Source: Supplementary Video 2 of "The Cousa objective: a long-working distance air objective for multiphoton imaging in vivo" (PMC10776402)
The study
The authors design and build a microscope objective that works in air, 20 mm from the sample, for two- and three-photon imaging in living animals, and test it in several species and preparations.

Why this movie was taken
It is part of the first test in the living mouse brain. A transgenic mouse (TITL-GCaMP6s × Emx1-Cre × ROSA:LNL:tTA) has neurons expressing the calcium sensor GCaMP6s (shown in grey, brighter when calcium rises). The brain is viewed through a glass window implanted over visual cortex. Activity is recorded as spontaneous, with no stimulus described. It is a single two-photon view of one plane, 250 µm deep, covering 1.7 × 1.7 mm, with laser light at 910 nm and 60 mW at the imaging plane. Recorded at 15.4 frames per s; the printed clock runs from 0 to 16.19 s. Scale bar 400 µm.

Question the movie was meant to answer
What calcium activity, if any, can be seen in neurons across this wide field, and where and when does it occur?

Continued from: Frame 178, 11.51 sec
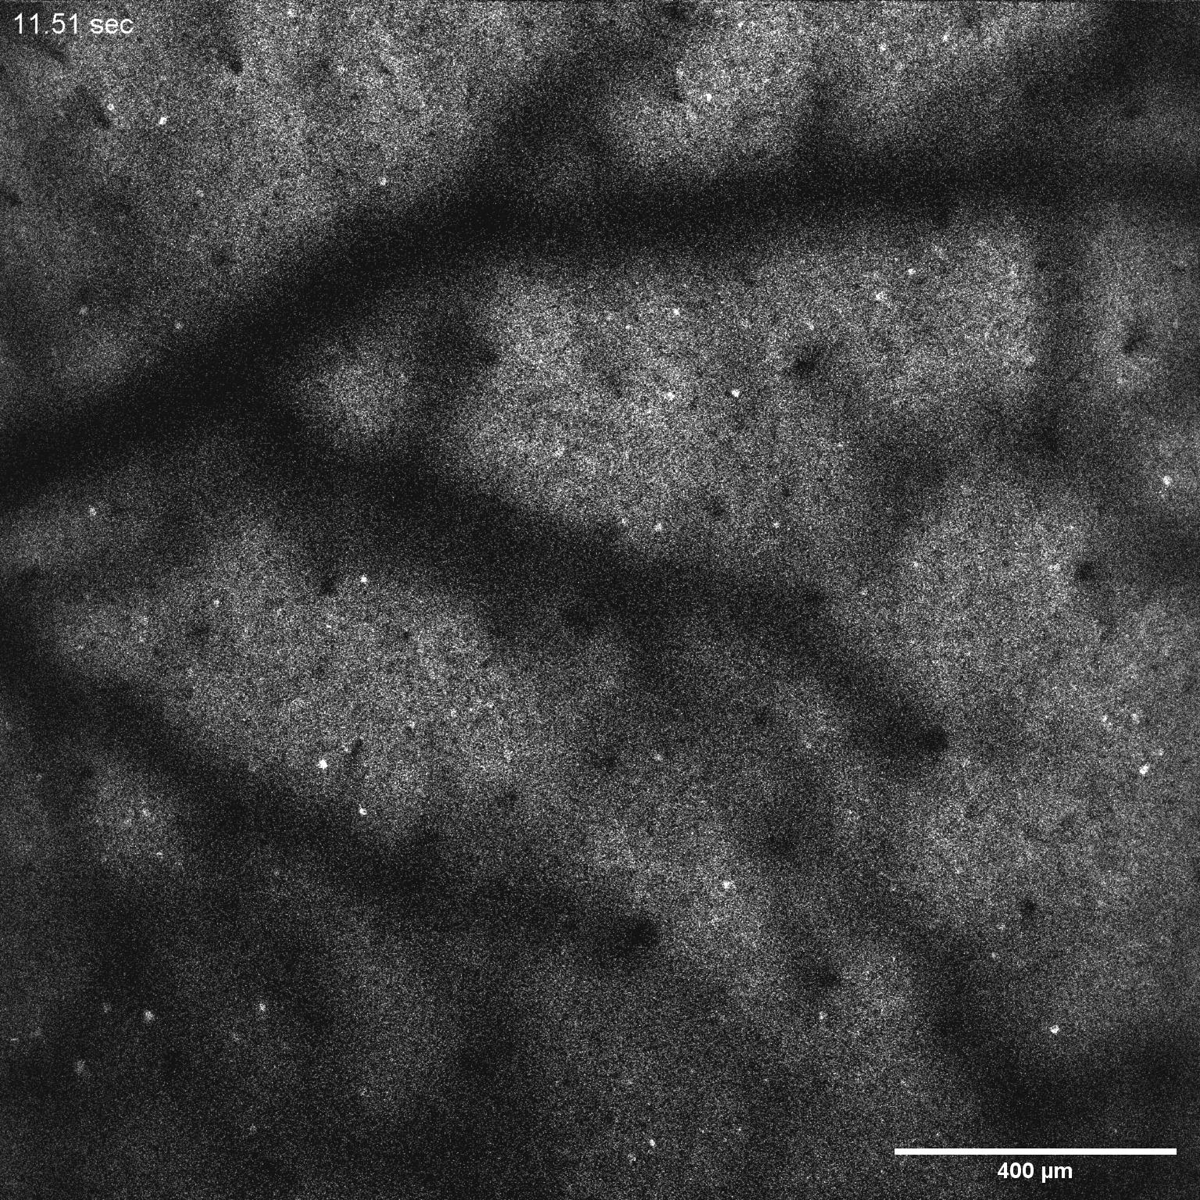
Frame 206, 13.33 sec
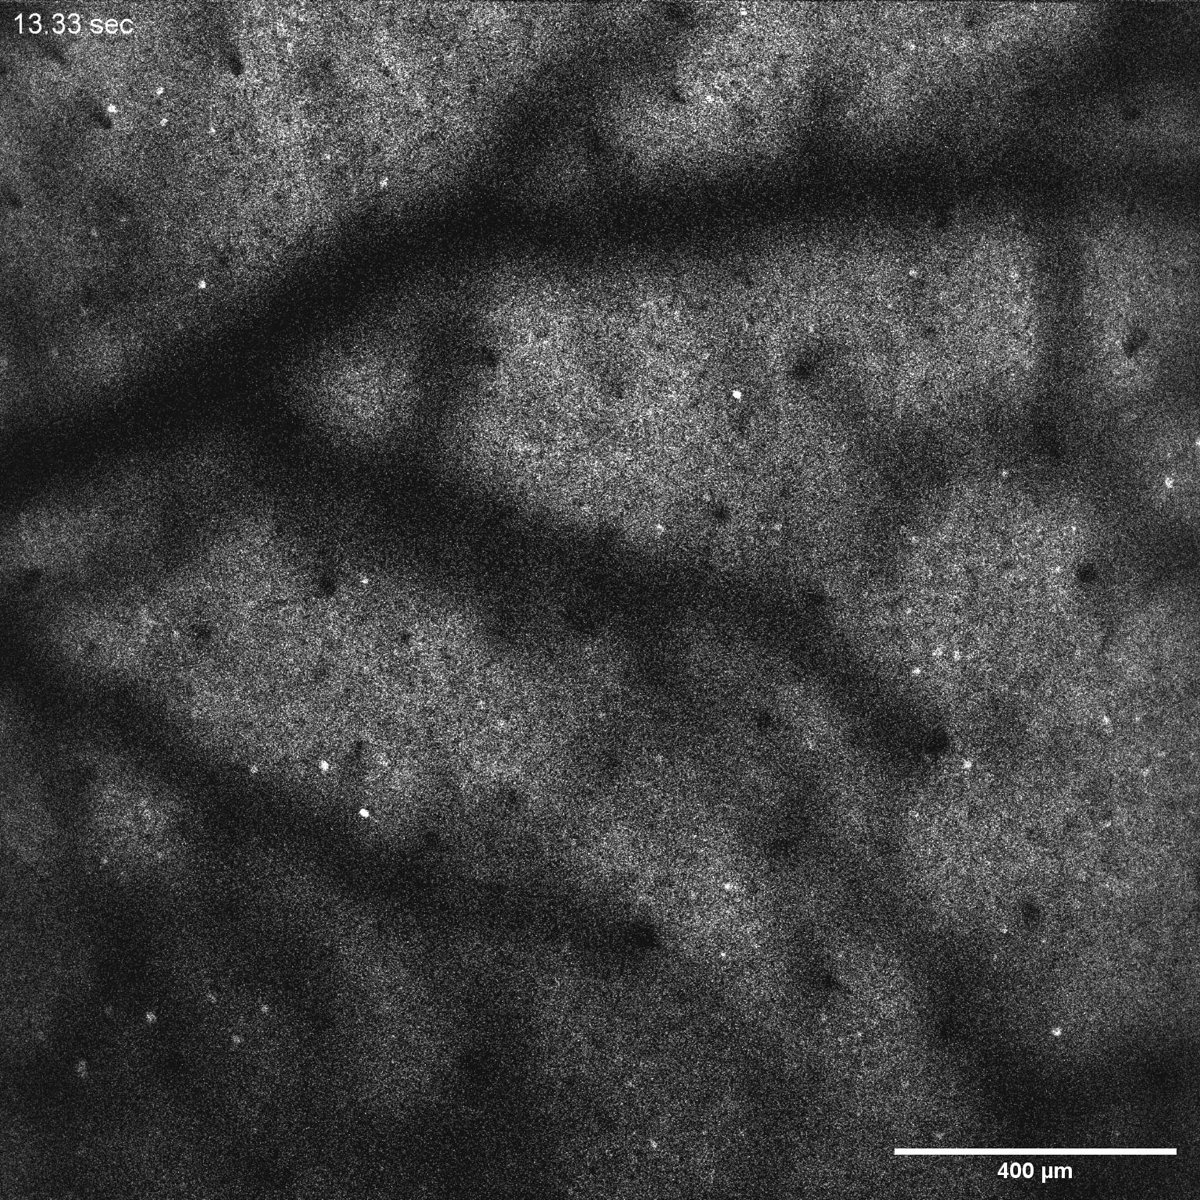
A tight group of excitatory neurons beside the far end of the middle vessel fires in sequence, giving the clearest local event since the group at 6.11 s. One soma brightens by 11.83 s, its neighbour about 30 µm away by 12.09 s, and two more toward the vessel by 12.2 to 12.4 s, all four within roughly 90 µm. Another cell, near the vessel's tip, joins by 12.09 s. Most are weaker by 13.33 s, as calcium clearance and GCaMP6s decay predict. Shared input with different delays or recurrent excitation are possible, but the stagger is slow for one direct synaptic step. The brain moves sideways by about 2 µm around 12.3 to 12.6 s and again around 13.1 to 13.4 s, perhaps because the animal moved; the first two onsets precede this, so motion did not create the sequence.

Elsewhere, the neuron bright between the upper and middle vessels since about 11.25 s stays bright, suggesting repeated spikes. The persistent cell near the far edge is nearly lost by 13.33 s, and a soma beyond the upper vessel builds from about 12.7 s to become one of the brightest. The neuropil rises slowly around the lowest vessel and in the far corner beyond the upper vessel, but hardly at all between the upper and middle vessels, so the shared signal is now regional.

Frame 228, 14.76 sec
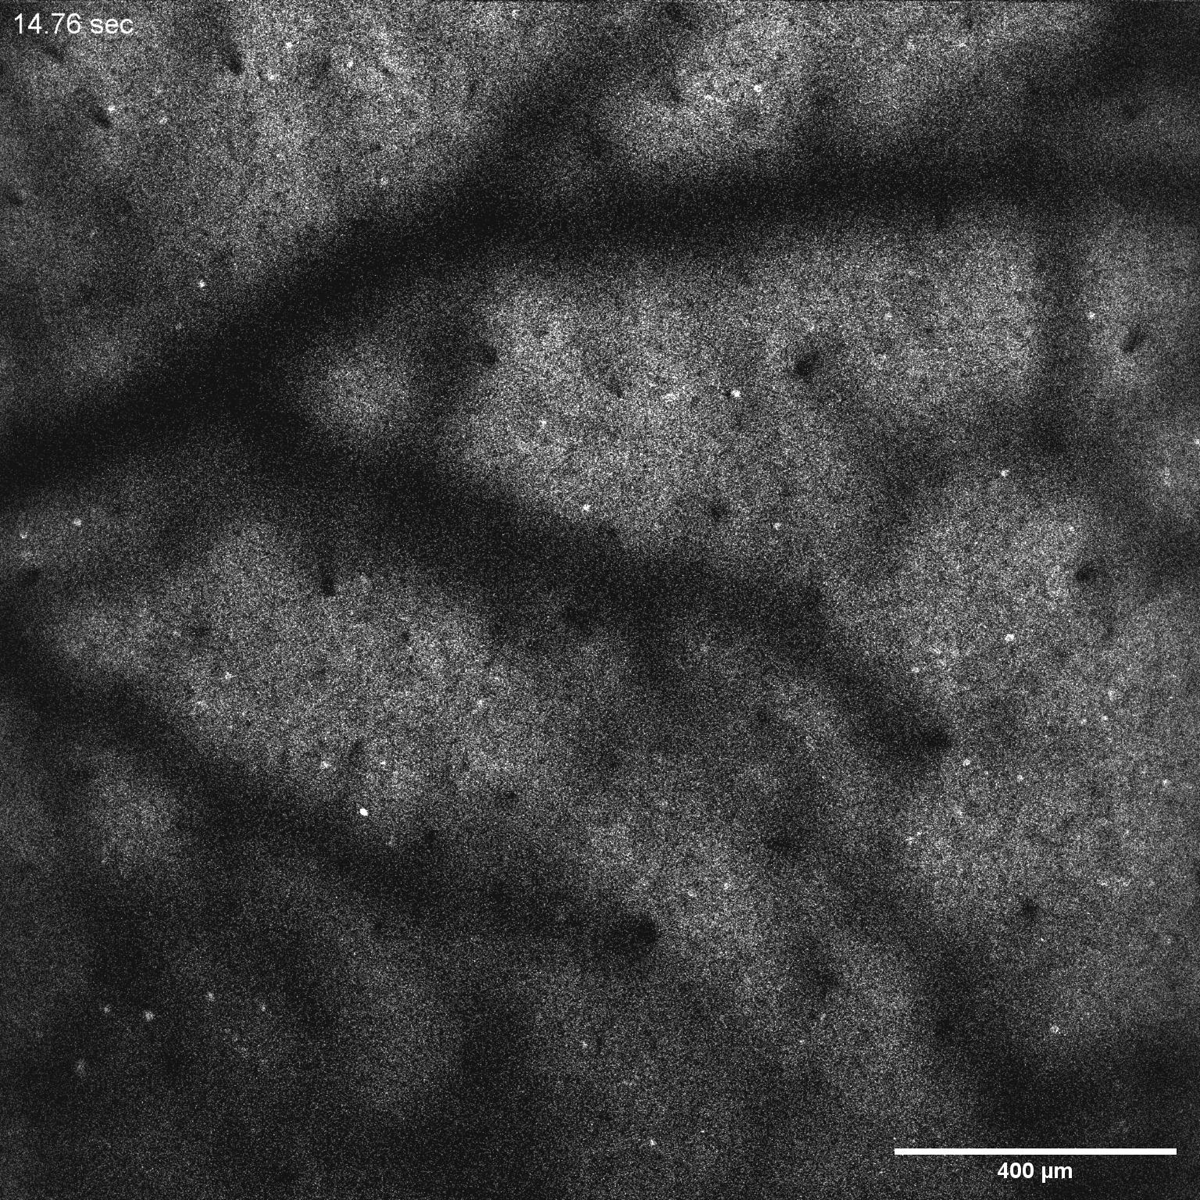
A strong regional surge sweeps the tissue around and beyond the lowest vessel, carrying a new local group of excitatory neurons with it. Neuropil there crests near 13.65 s at about 16 to 21% above its floor. It is also high in the far corner beyond the upper vessel, yet the cortex below the upper vessel stays at or below its previous level. More somata start to brighten between about 13.3 and 13.6 s than in any comparable stretch so far. In the clearest group, three lying within roughly 110 µm beyond the tip of the middle vessel rise together at about 13.5 s, then fade over the next second, as calcium clearance and GCaMP6s decay predict. The surge follows the second sideways movement of the brain, so arousal or movement may have driven it; a small change of depth could add to it but would not light one region and spare another so readily.

The earlier group beside the far end of the middle vessel fades progressively from about 13.3 to 13.9 s. By 14.04 s a soma about 100 µm from it and another below the upper vessel appear; the first stays strong to 14.76 s while the second fades. A third, bordering the middle vessel, builds from about 14.2 s. The neuron bright since about 11.25 s stays bright, suggesting repeated spikes.

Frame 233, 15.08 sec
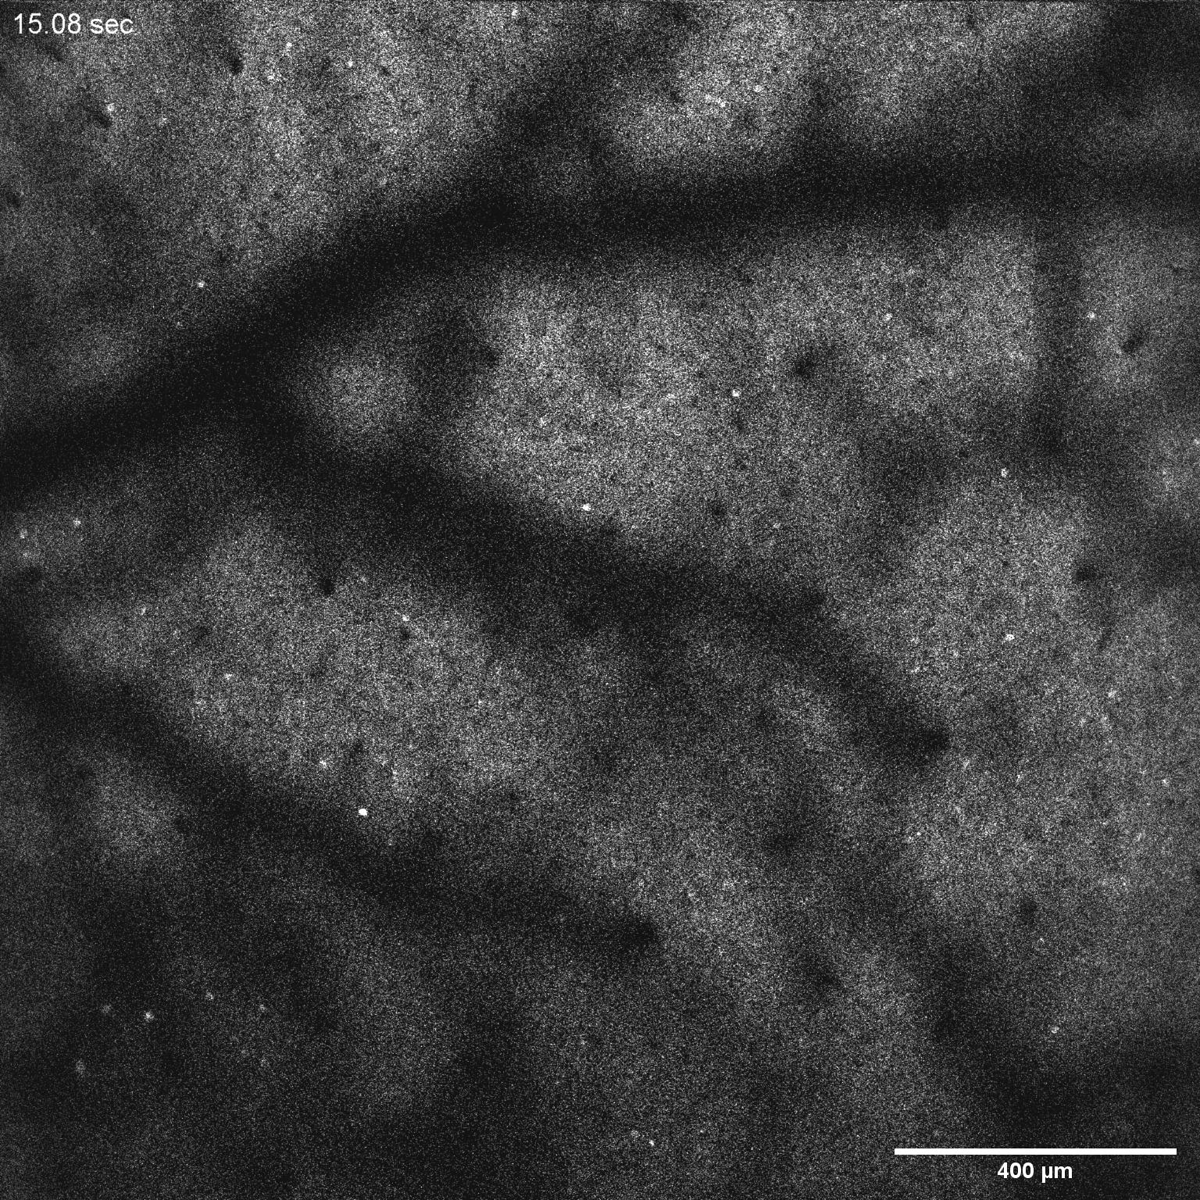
The population signal subsides across the cortex. The neuropil falls by about 4 to 5% in these 0.3 s, in nearly every lit region, as expected when shared drive stops and calcium is cleared from many dendrites and axons. The fall is broad although the surge before it was regional, so it is not just that one patch recovering.

Excitatory somata decline more slowly and each at its own pace. The cell just beyond the tip of the middle vessel, the group beyond it and the neuron bright between the upper and middle vessels since about 11.25 s all weaken gradually, with no abrupt loss. The tissue barely moves, so calcium clearance and slow GCaMP6s decay explain this without a change of focus.

New firing is scant. One neuron between the middle and lowest vessels, just emerging at 14.76 s, is clear by about 14.95 s and stays visible to 15.08 s. A second, low in the tissue below the lowest vessel's tip, brightens over the same time. The neuron bordering the middle vessel strengthens and holds. These cells brighten as the neuropil falls, so they are probably firing independently of the shared signal.

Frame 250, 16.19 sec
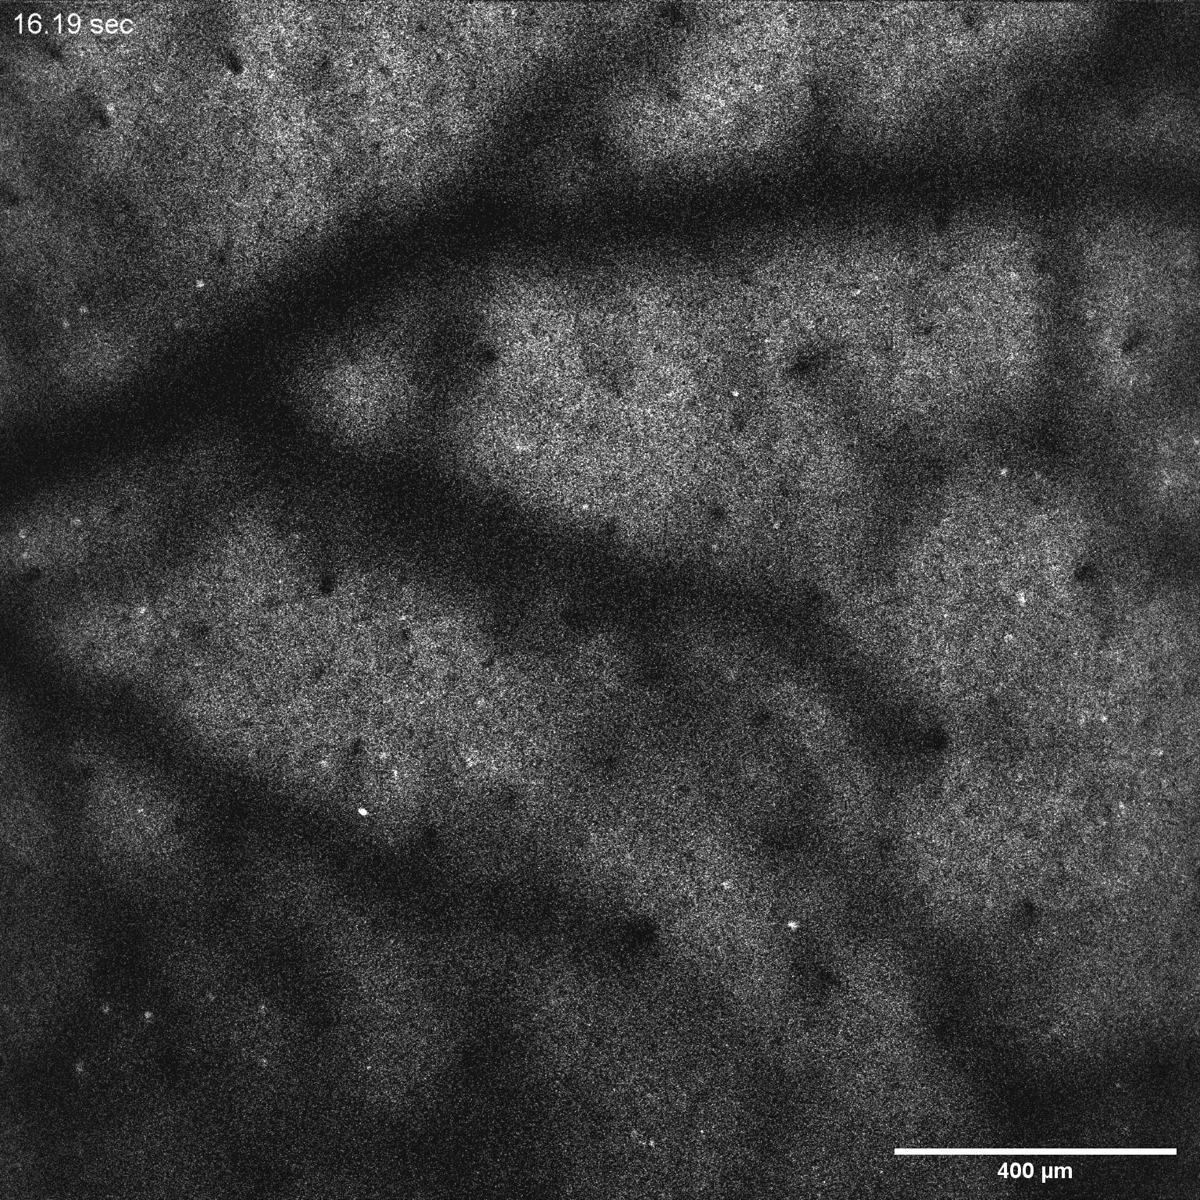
Spontaneous firing recruits new excitatory neurons as earlier responders recover, so activity is still turning over when the recording ends. Beyond the tip of the lowest vessel, a soma only just emerging at 15.47 s is bright by 15.79 s and holds to 16.19 s, as expected when a burst loads GCaMP6s with calcium. A second soma, about 110 µm away, is visible by the end. Beyond the middle vessel, another neuron strengthens from about 15.5 s while a neighbour about 60 µm away fades slowly. Their overlap and gradual, opposite courses favour separate calcium dynamics.

The neuron bordering the middle vessel also dims progressively, fitting calcium clearance and slow sensor decay. The bright cell by the lowest vessel, which appeared at about 11.5 s, stays steady, suggesting continued spiking.

The neuropil rests near its floor, with a slight rise at the end, so these late bursts are sparse. Over 16 s the cortex shows two levels of activity: scattered bursts that shift from cell to cell, and population surges in the neuropil near 2.4, 6.2, 9.85 and 13.65 s, each with its own regional pattern.

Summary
Excitatory neurons of mouse visual cortex, 250 µm down, fire spontaneously in two overlapping patterns. Single cells burst: spiking opens voltage-gated calcium channels, GCaMP6s binds the incoming calcium and brightens, and the signal fades as calcium is cleared and the sensor releases it. The first clear transients rise within 0.4 s, in three cells scattered across the field. Activity then keeps changing hands: few of the neurons bright at 2.86 s are still bright at 8.52 s, and most at 16.19 s are different again. Beneath this, the neuropil surges over hundreds of micrometres or more, near 2.4, 6.2, 9.85 and 13.65 s, by about 8 to 14% on average and up to about 20% locally. The 2.4 s surge is brief and spares the far corner beyond the upper vessel; the 9.85 s surge ramps everywhere; that at 13.65 s is concentrated around the lowest vessel. Small groups light up close together near 6.11 and 13.5 s, and in sequence from 11.83 to 12.4 s beside the middle vessel's far end. The neuropil also falls over the first 0.65 s, from an earlier event or from equipment settling.

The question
The movie answers this well for where and when, less well for why. Sparse somatic activity occurs on all sides of the vessels throughout the 16 s, with shifting membership. The best frames are 0.39 to 0.65 s (first transients), 2.21 to 2.86 s (sharp surge and decay), 4.03 to 4.23 s and 8.06 to 8.52 s (strong single-cell onsets), 9.55 to 10.27 s (slow surge and its end) and 13.33 to 13.65 s (regional surge with many somata). Somatic onsets crowd together beyond chance around 2.0 to 2.3 s and 13.3 to 13.6 s. The surges are not a change of laser power, because their regional patterns differ, and tissue structure stays in register until sideways movements of about 2 µm near 12.4 and 13.3 s. Each displayed frame averages about 0.3 s, so onsets are blurred. Neurons under vessel shadows may be missed, and fluorescence alone gives no spike counts.

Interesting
First, the neuropil surges have different shapes and regions. Changing brain state, long-range input or local recurrent activity could drive them. Confidence is high that they are real, low about the cause. The strongest regional one follows brain movement, so arousal or locomotion is a good guess. Recording pupil, running and field potential alongside would test this. Field potential would also exclude the epileptiform events reported in some mice combining Emx1-Cre with tTA-driven GCaMP6, which were brief and typically absent from visual cortex (PMC5604087).

Second, four neurons within about 90 µm brighten over roughly 0.6 s (11.83 to 12.4 s). This could be a local ensemble driven by shared or recurrent input. Confidence is moderate that the events are real, low that they are linked. Repeated recordings tested against shuffled event times, then optogenetic stimulation of one member, would test it.

Third, two neurons below the lowest vessel stay bright for about 8 s and then decline slowly together to about a quarter to a third of their brightness by 16.19 s. Tapering sustained firing or slow drift out of focus could explain this, and I cannot choose confidently. A calcium-independent red marker or targeted patch recording would separate these.

